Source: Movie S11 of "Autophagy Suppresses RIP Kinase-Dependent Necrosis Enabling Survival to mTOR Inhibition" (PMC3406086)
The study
The authors treat cultured human renal cancer cells with the mTOR inhibitor CCI-779 (temsirolimus), with chloroquine (CQ, which blocks lysosomal degradation and so autophagy), or with both, and test how the cells respond.

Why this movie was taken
It is one of 16 movies comparing two VHL-mutant lines, RCC4 and A498, with or without re-expressed VHL, each untreated, with CQ, with CCI-779, or with both. This one shows A498 with VHL in 40 µM CCI-779 alone. Single panel, greyscale transmitted light (looks like phase contrast), no fluorescent marker. Olympus IX71 inverted microscope in an environmental chamber; one image every 10 min for 30 h (182 frames). The exact time of drug addition relative to the first frame is not stated. No scale bar. The text at the top appears to be stage coordinates, not a clock.

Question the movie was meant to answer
How do A498 cells with VHL behave over about 30 h in CCI-779 alone, in number, shape and survival, for comparison with the other treatments?

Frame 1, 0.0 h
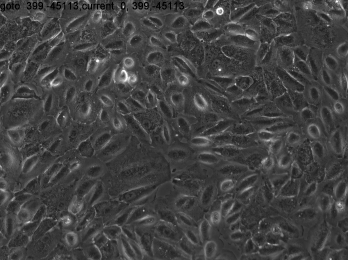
These are A498 clear-cell renal carcinoma cells, epithelial-derived cells that lack working VHL, here with VHL put back. VHL is part of a ubiquitin ligase that marks HIF-α for destruction in normal oxygen, so its return should lower HIF signalling. In these cells mTORC1 couples nutrients and growth factors to protein synthesis and restrains autophagy. CCI-779 with FKBP12 inhibits mTORC1, which in other cells slows growth and division and releases autophagy; at tens of micromolar it can also inhibit the mTOR kinase more directly. With no chloroquine here, lysosomes should still be able to complete autophagy, so the test is whether cells merely slow down, adapt or die.

At the start the population is alive and attached, forming a nearly confluent monolayer. Most cells are spindle-shaped or oval, pressed side by side in locally aligned groups. Among them lie a few very large, thinly spread cells with granular material around the nucleus, possibly polyploid or senescent. A handful of rounded, strongly refractile cells could be dividing or dying; one frame cannot separate these. Drug timing is unknown, so this may not be an untreated baseline, and autophagy itself is not visible without a marker.

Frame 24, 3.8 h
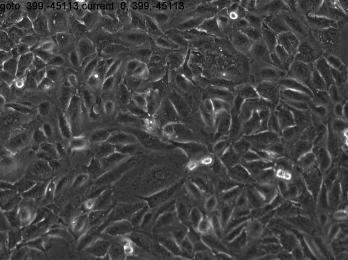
The population is still dividing and spreading, so CCI-779 has not caused an early general arrest of mitosis or mass detachment. Around 3 h, compact, strongly refractile paired cells appear in several places. Beside the central giant cell, one rounded, elongated cell becomes two separating bodies by 3.8 h, as expected of cytokinesis. Cells already in late G2 could probably complete mitosis even with mTORC1 blocked, because that pathway mainly limits growth and entry into the cycle.

Meanwhile, many oval cells with thick halos flatten into broader, angular shapes and shift among their neighbours. This may be recovery from handling rather than a drug response, though focus could also alter the halos. The giant cell stays attached, its nucleus now easier to see. One round refractile cell near the top remains round throughout while drifting, which favours a dead or arrested cell over ordinary mitosis. A few irregular granular bodies could be blebbing cells or re-spreading daughters, so death remains uncertain.

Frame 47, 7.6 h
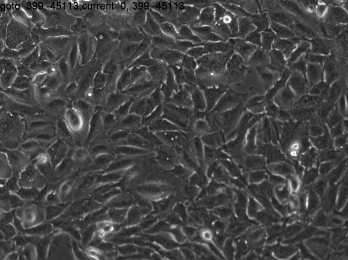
The cells keep completing mitosis in CCI-779, so the early divisions were not a single burst. Near the lower edge, one cell rounds up by 6.3 h, is two touching bodies at 7.0 h and becomes irregular as it starts to flatten by 7.6 h. This speed suggests mitotic exit and re-adhesion still work, although entry into new cell cycles could already be slowing. Several beaded bodies at 4.5–5.6 h vanish into the monolayer within about an hour without obvious remnants, which favours blebbing, re-spreading daughters.

One cell takes a different course. On the left it contracts at about 4.6 h, rounds by 4.8 h, shrinks to a tiny bright body from 5.0 h and turns dull and granular by 7.5 h without re-spreading. That course favours apoptosis followed by loss of membrane integrity, so scattered death has already begun. The round cell near the top never divides or spreads, so it is probably dead or arrested.

The central giant cell loses visible spread area as spindle cells crowd its margins, and its centre looks thicker, suggesting retraction or overgrowth. Also on the left, another large cell domes up between 6.3 and 7.6 h, possibly entering mitosis or losing adhesion. A few small gaps have opened, but there is no general cell loss.

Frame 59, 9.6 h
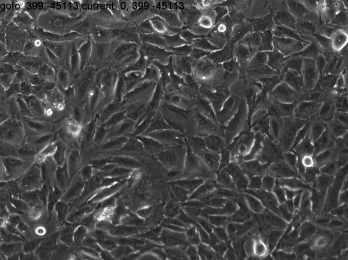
The population is still cycling into mitosis, and cells re-spread promptly afterward. In the left group, an oval cell rounds at 9.0 h, appears as two touching bodies at 9.3 h and two beaded bodies by 9.6 h, a course that fits cytokinesis followed by blebbing. Near the lower edge, a round cell at 8.0 h becomes a beaded chain at 8.3 h and merges into the monolayer by 8.6 h. More cells round up by 9.6 h, so CCI-779 has not blocked mitotic entry, though without counts a slower G1 cannot be excluded.

The large domed cell on the left stays smooth until 8.3 h, blebs abruptly by 8.6 h, looks bilobed at 9.3 h and is granular and flatter at 9.6 h. This favours late mitosis with re-spreading, but death is possible because two daughters are not clear.

Neighbours also narrow the gap beside the upper giant cell, so motility persists. The round cell near the top is still unchanged, probably dead or arrested.

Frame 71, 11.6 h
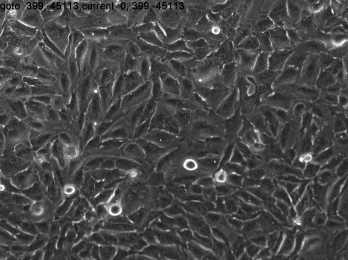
The population keeps cycling through mitosis under CCI-779, so cells still turn over nearly 12 h into the movie. The clearest entry is in the centre: a broad, flat cell pulls into a three-pointed shape by 11.3 h and is a smooth sphere by 11.6 h. That speed fits mitotic rounding, in which focal adhesions disassemble and cortical actomyosin stiffens. At least two other cells are round by then. Exit is also quick: the bright cell near the lower edge is round at 9.9 h, beaded at 10.3 h and back in the monolayer by about 11.3 h, and two cells on the right follow a similar course.

Not every cell recovers. On the right, a cell that had rounded by about 9.0 h shrinks and turns granular from 10.0 h, and is still compact with a small bright bleb at 11.6 h, so it is probably dying. Beside the central giant cell, a granular cell condenses by 10.5 h into a small bright body that stays. At upper left, two small round cells lie together by 10.0 h; one is gone by 11.0 h and the other dulls at 11.6 h. These probable deaths are scattered but no longer single. A granular cell on the left also stays raised, its fate unclear. Spindle cells move over the thin strip beside the giant cell, either a small gap or its flat margin, so motility persists. Slower growth or increased autophagy remains possible.

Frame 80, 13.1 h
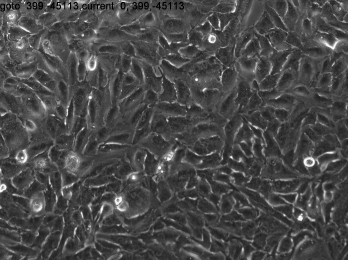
The population is still completing mitosis at about 13 h, and the central cell that rounded at 11.6 h confirms it: the sphere is two beaded bodies by 11.9 h, two separate bodies by 12.1 h, and flattens from 12.3 h. A nearby spindle cell then rounds between 12.3 and 12.6 h, blebs along its length by 12.9 h and forms two clusters by 13.1 h. Similar sequences at upper left and far right suggest that spindle, cytokinetic and adhesion machinery all still work under CCI-779. The blebs probably reflect cortical contraction at mitotic exit.

Re-spreading is uneven. Beside the large flat cell, two bodies remain compact for over half an hour after neighbouring material flattens, so they may be slow daughters or dying cells. On the right, the body I called probably dying stays in the same place, loses its bright bleb by about 12.4 h and becomes a smooth sphere by 12.9–13.1 h. It has now been round for about four hours without dividing, so lasting arrest, or swelling of a dead cell, fits better than ordinary mitosis. The granular left cell stays raised, making simple post-mitotic re-spreading less likely. The monolayer remains intact.

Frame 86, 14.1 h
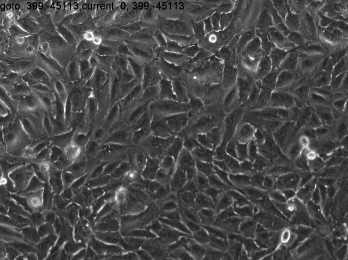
The cells are still dividing at 14 h, and daughters rejoin the monolayer quickly. At upper left, a cell rounds by 13.3–13.4 h and is two touching bodies by 13.8 h. Such short rounding suggests that CCI-779 is not delaying spindle assembly or chromosome segregation here, though it says little about G1 length. The two central clusters from 13.1 h flatten within about 20 minutes, supporting mitotic exit. Another cell is rounding near the lower edge by 13.9 h.

The compact bodies beside the large flat cell spread into broader granular material by 13.9–14.1 h, favouring slow daughters over death. On the right, the paired spheres at 13.8 h are not clearly sisters, because the upper one seems to arise from a neighbour rounding beside the existing sphere; whether either divides is unclear. The cell next to them contracts, blebs at 13.6 h and largely flattens by 14.1 h.

Another left-hand cell contracts by 13.1 h, condenses to a small bright body at 13.4 h, is dull and granular by 13.8 h and has nearly vanished by 14.1 h, a fast course that favours apoptosis. A small irregular body at lower right stays compact and is probably dying or dead. The monolayer remains intact, so death is still sporadic.

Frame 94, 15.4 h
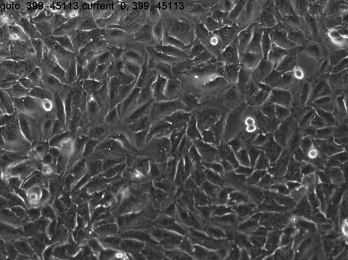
The cells are still entering and finishing mitosis past 15 h, and some broad, well-spread cells now take part. To the right of centre, a flat cell with a visible nucleus is still spread at 14.9 h; a round, refractile cell takes its place by 15.2 h and is two touching bodies by 15.4 h, so rounding through cytokinesis takes about half an hour. Another spread cell at upper right rounds by 15.2 h, retracting enough to leave a smooth gap, and others on the left and at the right edge round by 15.4 h. The earlier upper-left pair and the oval cell at lower right both return to the monolayer.

On the right, the upper sphere flattens by 14.6 h, so it was probably leaving mitosis rather than entering it. Its neighbour stays round and undivided, now more than six hours after it first rounded, favouring arrest or death. The small irregular body at lower right shrinks and fades, perhaps through detachment or uptake by neighbours. The upper giant cell looks thicker and narrower, which suggests retraction. Loss is still sporadic.

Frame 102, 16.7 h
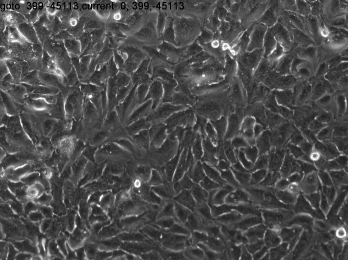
The cells are still dividing, and daughters now visibly rebuild the sheet. The pair right of centre blebs at 15.6 h, flattens from 15.9 h and lies as adjoining, thin-edged cells by 16.6 h, about an hour after cleavage. At upper right, the cell that rounded beside the smooth gap blebs at 15.9 h and spreads along its edge, and the gap is closed by 16.6 h. That gap was therefore probably space released by mitotic retraction, not cell loss.

Entry continues too: beside the persistent round cell near the top, a neighbour is a large sphere at 16.1 h and two small linked bodies by 16.6 h. A left-hand cell rounds and re-spreads within the same interval.

The right-hand sphere is still undivided more than seven hours after it rounded, strengthening arrest or death. Beside the central giant cell, the small bright body present since about 10 h blurs at 15.4–15.6 h and gives way by 15.7–16.1 h to a slightly larger oval one that persists; this is the same dying cell changing, or a second cell dying in the same place. Two compact spheres at the top remain ambiguous. CCI-779 still causes no general collapse.

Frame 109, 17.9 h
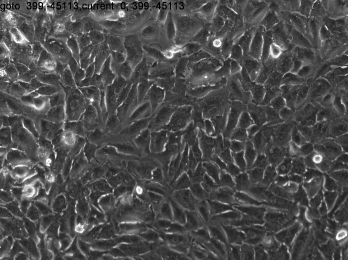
The cells are still dividing at nearly 18 h, but small cells that condense without recovering are becoming more noticeable. Near the top, the linked daughters beside the persistent round cell flatten by about 17.1 h, while that cell stays unchanged. Above the upper giant cell, another cell is rounded by 17.6 h and becomes two irregular, joined bodies by 17.9 h, so mitotic exit remains quick under CCI-779. To the right, a contracting cell rounds only partly over about an hour, slower than the mitotic rounding seen elsewhere, so mitotic entry is possible but unproven.

On the left, a cell condenses at 17.1–17.2 h into a bright body far smaller than the mitotic spheres, then turns irregular by 17.9 h; this favours apoptosis, though there is no death marker. Below it, a beaded, compact cell could be dying or leaving mitosis. The raised granular left cell draws inward, consistent with weakening adhesion. The right-hand sphere remains undivided nearly nine hours after rounding, and the cell that rounded at the right edge at 15.4 h has not divided either. Neighbours keep the sheet nearly continuous, so losses still look sporadic.

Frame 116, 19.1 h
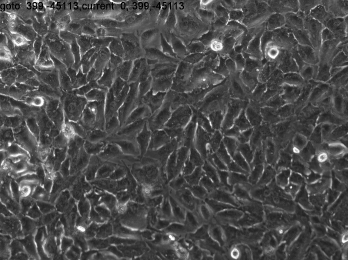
The population shows division and cell death side by side, with deaths more evident than before. Near the lower edge, a cell rounds at 18.1–18.2 h, is beaded by 18.6 h and largely flattens by 18.9 h, while another nearby becomes a sphere by 19.1 h. CCI-779 is therefore still not blocking mitotic entry or exit. The slowly contracting cell at upper right now has a bright round part, but a soft lobe stays beside it, so it may be a thick, partly attached cell rather than one in mitosis. On the left, a crescent-shaped domed cell likewise draws into a bright ring by about 18.4 h and stays so without dividing.

On the right, a spiky cell condenses by 18.1 h into a tiny bright body that never re-spreads, which favours apoptosis. The condensed bodies on the left and near lower centre turn dull and granular between 18.2 and 18.7 h, probably as dying cells lose membrane integrity. Lower left, a blebbed sphere shrinks to a bright remnant. The persistent round cell near the top becomes lobed, through late blebbing or an overlapping neighbour. The sheet remains continuous, so survivors still cover the losses.

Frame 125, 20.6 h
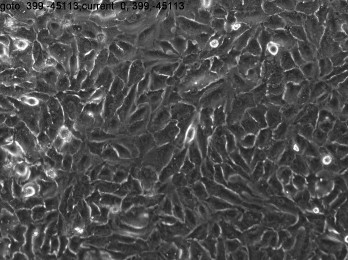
The population is still dividing past 20 h, but more rounded cells now fail to resolve. Near the lower edge, the sphere from 19.1 h elongates by 19.2 h, is a compact, uneven body at 19.6 h and has merged into the sheet by 19.9 h, fitting cytokinesis and rapid re-spreading. Beside the right-hand sphere, a domed cell's place is taken by beaded bodies at 19.6 h that flatten by 19.9 h, also suggesting mitotic exit. A central spindle cell thickens and contracts between 20.2 and 20.6 h, probably entering mitosis.

By contrast, the upper-right rounded cell remains undivided beside its smooth, soft-edged lobe, so mitotic delay and a thick, partly attached interphase cell both remain possible. The left-hand ring is also undivided two hours after forming, and the right-hand sphere is unchanged more than eleven hours after rounding. Near the top, the persistent round cell is single again by 19.6 h, so its lobed shape probably came from an overlapping neighbour. At lower right, an irregular body condenses from 19.9 h into a small bright one, favouring apoptosis. The granular left cell rounds further yet stays attached. Neighbours keep the sheet continuous, so losses remain limited.

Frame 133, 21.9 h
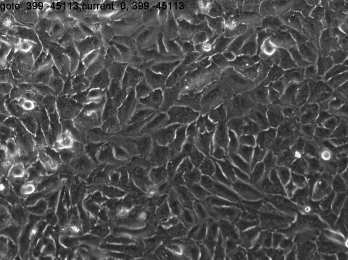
The cells are still completing mitosis at nearly 22 h, while two compact round cells near the top now seem to be breaking down. The central spindle cell, which I called probably mitotic, is a sphere by 20.7 h, two beaded bodies by 21.0 h, and has largely flattened into the sheet by 21.4–21.7 h. Its cleavage and re-adhesion machinery therefore still works under CCI-779.

Of the two cells near the top, the one that has been round since the start turns granular from about 21.0 h, and the other, compact only since about 20 h, dulls at 21.7 h. This probably reflects late loss of membrane integrity and favours death over reversible arrest. The upper-right rounded cell widens into a crescent without a clear cleavage, as a thick cell still partly attached to the sheet would; slippage out of mitosis is possible but unproven. The right-hand sphere stays undivided nearly thirteen hours after rounding.

On the left, the raised granular cell becomes jagged but remains attached, a smaller granular neighbour spreads into diffuse material, and a small bright body persists from 21.0 h, probably another dying cell. Survivors still keep the sheet continuous.

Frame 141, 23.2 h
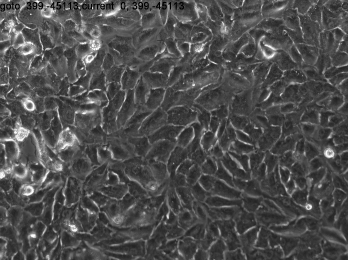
The balance on the left now seems to tip further toward loss, with a cell detaching faster than its neighbours can cover the space. Between 23.0 and 23.2 h, a strongly blebbed, granular body appears there beside a newly bared smooth gap. Such abrupt contraction fits apoptotic blebbing, though violent mitotic exit remains possible until it either re-spreads or condenses. The raised granular cell nearby stays jagged but anchored.

At upper left, one cell draws into a granular ring between 22.4 and 22.5 h, and a spindle cell just below it contracts separately by 22.7 h, so the two touching bodies at 22.7–23.0 h are probably neighbours rather than sisters. The upper one is granular and the lower compact at 23.2 h, and neither has re-spread, so both may be dying.

The upper-right rounded cell is still a crescent without visible daughters, so it is either a domed cell or one that has slipped out of mitosis. The right-hand sphere stays undivided fourteen hours after rounding, while a small bright body beside it disappears by 22.4 h, through detachment or uptake. Elsewhere, survivors still form a continuous sheet.

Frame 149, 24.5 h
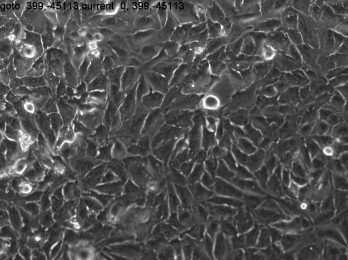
The cells are still retracting fast enough to form what look like new mitotic spheres, and their neighbours still reseal the sheet. Beside the upper giant cell, a broad, flat cell is spread at 24.0 h, angular at 24.4 h and a large smooth sphere by 24.5 h, baring a patch of substrate. This fits mitotic entry, in which adhesions disassemble and the cortex stiffens. The sphere is about 1.4 times as wide as typical mitotic spheres in this movie, or roughly two and a half times their volume, so the cell is probably polyploid, but division is not yet shown.

On the left, the blebbed body stays beaded for over an hour without re-spreading, favouring death over violent mitotic exit. Neighbours cover the gap beside it by about 23.9 h, so my earlier suggestion that loss was outpacing coverage was premature. At upper left, the two contracted neighbours still do not spread, which also favours death. The raised granular cell collapses into a lower, angular shape, through re-spreading or overgrowth.

The upper-right crescent contracts again into a compact, rounded body, so it keeps changing shape without dividing. The right-hand sphere remains undivided more than fifteen hours after rounding.

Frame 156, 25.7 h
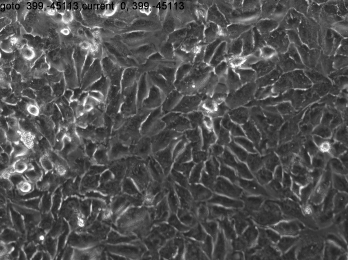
The large central cell now leaves mitosis, while several compact cells lose integrity. Its sphere stays smooth through 25.2 h, is a cluster of blebs at 25.4 h and mostly flattens by 25.7 h as the bared patch is covered. That course fits mitotic exit with cortical blebbing and re-adhesion, about an hour after rounding, so even a large cell can still run this program in CCI-779. Two daughters are not resolved, so failed cytokinesis is possible.

The right-hand sphere, undivided for more than sixteen hours since it rounded, turns rough by 25.5–25.7 h, favouring death over stable arrest. At lower right, the small bright body becomes diffuse between 25.5 and 25.7 h, and at upper left two compact bodies dull from about 25.4 h, both probably late membrane failure. Above them, a cell condenses by 24.9 h into a small body that persists, favouring a new apoptosis. The blebbed left body still has not re-spread. An irregular refractile body appears near the upper-right cell at 25.7 h, its fate open. The sheet remains continuous.

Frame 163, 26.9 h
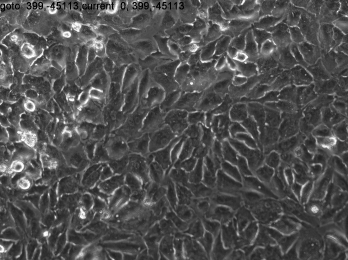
The cells still round and re-spread quickly at nearly 27 h. Near the upper giant cell, one cell contracts by 26.0 h, is a smooth sphere at 26.2 h, blebs by 26.5 h and mostly flattens by 26.9 h, fitting rapid mitotic exit, although two daughters are not clearly resolved. The large central cell's last blebs also disappear by about 26.2 h, so its re-adhesion succeeds even if its ploidy remains unknown. The irregular body above the newly dividing cell has become compact and hollow-looking but has not spread.

Elsewhere, the cells' fates stay divided. The upper-right rounded cell lowers and widens again with a broad dark centre, more like a domed, attached cell than one held in mitosis. The right-hand sphere loses its round form and becomes lobed by 26.9 h, supporting death unless a neighbour overlaps it. At upper left, a round body turns beaded by 26.7 h, either dying or exiting mitosis. The small lower-right body is rounded again, so my reading of progressive membrane failure was premature. The blebbed left body still does not re-spread, while survivors keep the sheet continuous.

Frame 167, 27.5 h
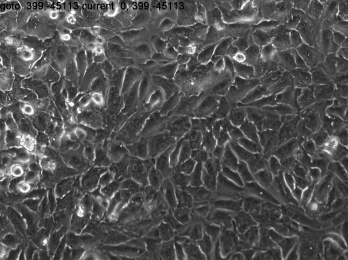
The cells' re-adhesion machinery still works under CCI-779 at 27.5 h, while dead or dying cells continue to break up without a general collapse. Below the upper giant cell's neighbours at upper right, the last compact, thick-edged cells flatten into the sheet by 27.5 h, consistent with completed post-mitotic spreading. On the left, one of two adjoining thick, block-shaped cells rounds from 27.2 h into an oval, but only partly, so mitotic entry, retraction and early death all remain possible.

The right-hand sphere, lobed at 26.9 h, becomes a rough granular cluster from 27.0–27.2 h, strengthening death after its long arrest. The small lower-right body dulls again; its repeated changes probably make refractility alone a poor measure of membrane integrity. Near the top, a compact body shifts abruptly between 27.0 and 27.2 h, as a loosely attached or dead cell would. The hollow-looking upper-right body stays round, and the left blebbed body remains unspread. Survivors still cover the surface.

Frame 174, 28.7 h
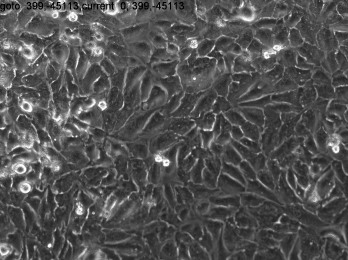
The cells are still dividing after more than 28 h in CCI-779. Below the centre, a spread cell contracts by 28.2 h, is a smooth sphere by 28.5 h and is two small touching bodies by 28.7 h, so rounding through apparent cytokinesis takes about half an hour. At upper right, the cell that stayed domed and undivided for over ten hours is in place until 27.8 h, becomes a bright sphere by 28.0–28.2 h, elongates at 28.5 h and forms a beaded pair by 28.7 h. Unless another cell took its place, its long rounding was therefore probably partial detachment in interphase, not mitotic arrest or slippage. A cell at the top edge also contracts, possibly entering mitosis.

The hollow-looking body at upper right dulls by 27.8 h and leaves only faint granular material by 28.2 h, through late re-spreading or death. On the left, the partly rounded cell shrinks into a small compact body that separates from its partner by 28.7 h, favouring early death, though a slow daughter is possible. The blebbed left body stays granular until 28.3 h, then abruptly loses contrast, probably as its membrane fails. A compact bright body appears beside the right-hand granular cluster, perhaps a fragment of it. The sheet remains continuous.

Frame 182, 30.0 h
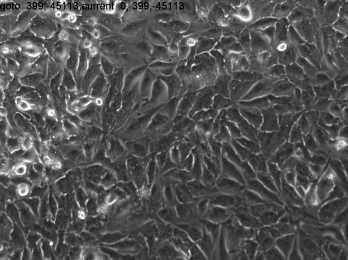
The cells end the movie still dividing, with scattered deaths in a sheet that survivors keep continuous. Below the centre, the paired bodies turn irregular at 28.8 h and largely flatten by 29.2–29.3 h, confirming mitotic exit and rapid re-adhesion. The upper-right pair separates by 29.2 h but recovers unequally: one daughter spreads into faint granular material by 29.8 h while its sister stays compact, perhaps slow to re-adhere or failing.

On the left, the small body that separated from its partner blebs at 29.3 h and is compact again by 29.8 h without spreading, strengthening death. Nearby, another cell condenses between 28.8 and 29.2 h into a small bright body that persists, probably a new apoptosis. A long-rounded upper-left cell flattens unevenly and becomes granular, suggesting late deterioration or re-spreading. The left-hand ring formed at about 18.4 h is still smooth and undivided, so it is probably arrested, dead or loosely attached; the upper-right cell's late division shows that long rounding need not be terminal.

Over 30 h, CCI-779 alone therefore neither blocks mitosis nor collapses this population. Slower growth or raised autophagy remains possible, and this movie cannot attribute the deaths to the drug.

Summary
A498 cells with VHL form an epithelial-like sheet in which rounding and division open space, and re-spreading and neighbour movement close it. mTORC1 normally supports growth and restrains autophagy, but neither is directly visible here. At 0 h the sheet is nearly confluent, with spindle or oval cells and a few giant ones. By 4–13 h most cells have flattened into broader, angular shapes.

Divisions recur throughout CCI-779 exposure: cells round, blebs or paired bodies appear, and cells usually re-spread within about an hour (for example 11.6–12.3 h and 28.2–29.3 h). Scattered cells condense and fail to re-spread from about 5 h onward (left at 4.6–7.5 h, beside the central giant cell from 10 h, left at 13.1–13.8 h). Compact bodies lasting three hours or more then accumulate, from two or three at once at 7–10 h to about eight from 20 h, increasingly on the left. The right-hand cell rounds at about 9.0 h, never divides and turns rough, then granular, at 25.5–27.2 h. Survivors keep the sheet continuous at 30 h.

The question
The movie answers most of it. In CCI-779 alone, most cells survive, stay attached and move, and mitosis continues to the end (3.8, 13.1, 15.4, 28.7 h). Brief rounding events, a rough index of division that also counts blebs and fragments, do not decline: 17–22 per five hours up to 25 h here, against 17–26 in the untreated companion movie. This fits reports that most renal cancer lines in culture respond only mildly to rapalogs (PMC2570519).

Flattening into broad, angular cells also occurs untreated, so it need not be a drug effect. Death is modest: persistent compact bodies peak near eight at once here and near four untreated, from single fields, so a small drug effect is possible but unproven. With CQ plus CCI-779, such bodies reach 15–20 and about 44% of the field is bare by 27–30 h; CQ alone opens only small gaps, about 2%. Survival under CCI-779 therefore seems to depend on lysosomal function, probably autophagy, although CQ is not specific to autophagy. Number is not settled: this field starts full, the untreated one starts sparser, and cells could not be counted reliably in the sheet. Drug timing is uncertain.

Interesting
First, long rounding has more than one fate. The right-hand cell stays compact for over sixteen hours and then degenerates, whereas the upper-right cell, partly rounded from about 17 h, becomes a true sphere only at 28.0 h and divides by 28.7 h. The second was probably a domed interphase cell; replacement by another cell is less likely. H2B-fluorescent imaging with a caspase reporter would separate arrest, death and loose attachment.

Second, a very large cell rounds at 24.5 h to about 1.4 times the usual mitotic diameter, baring substrate, then blebs and flattens by about 25.7 h without clear daughters. This could be failed cytokinesis maintaining polyploidy; confidence is low because daughters may be hidden. Tracking labelled nuclei and measuring DNA content would test it.

Third, compact bodies gather on the left by 20–30 h while neighbours cover the gaps. The untreated sheet also gathers rounded cells near one edge as it fills, which makes crowding more likely than a drug effect; crowded epithelia elsewhere extrude live cells that then die (PMC4337653). The cause here is still a guess. Mapping caspase-positive events against local density in several fields, with and without drug, would test it.

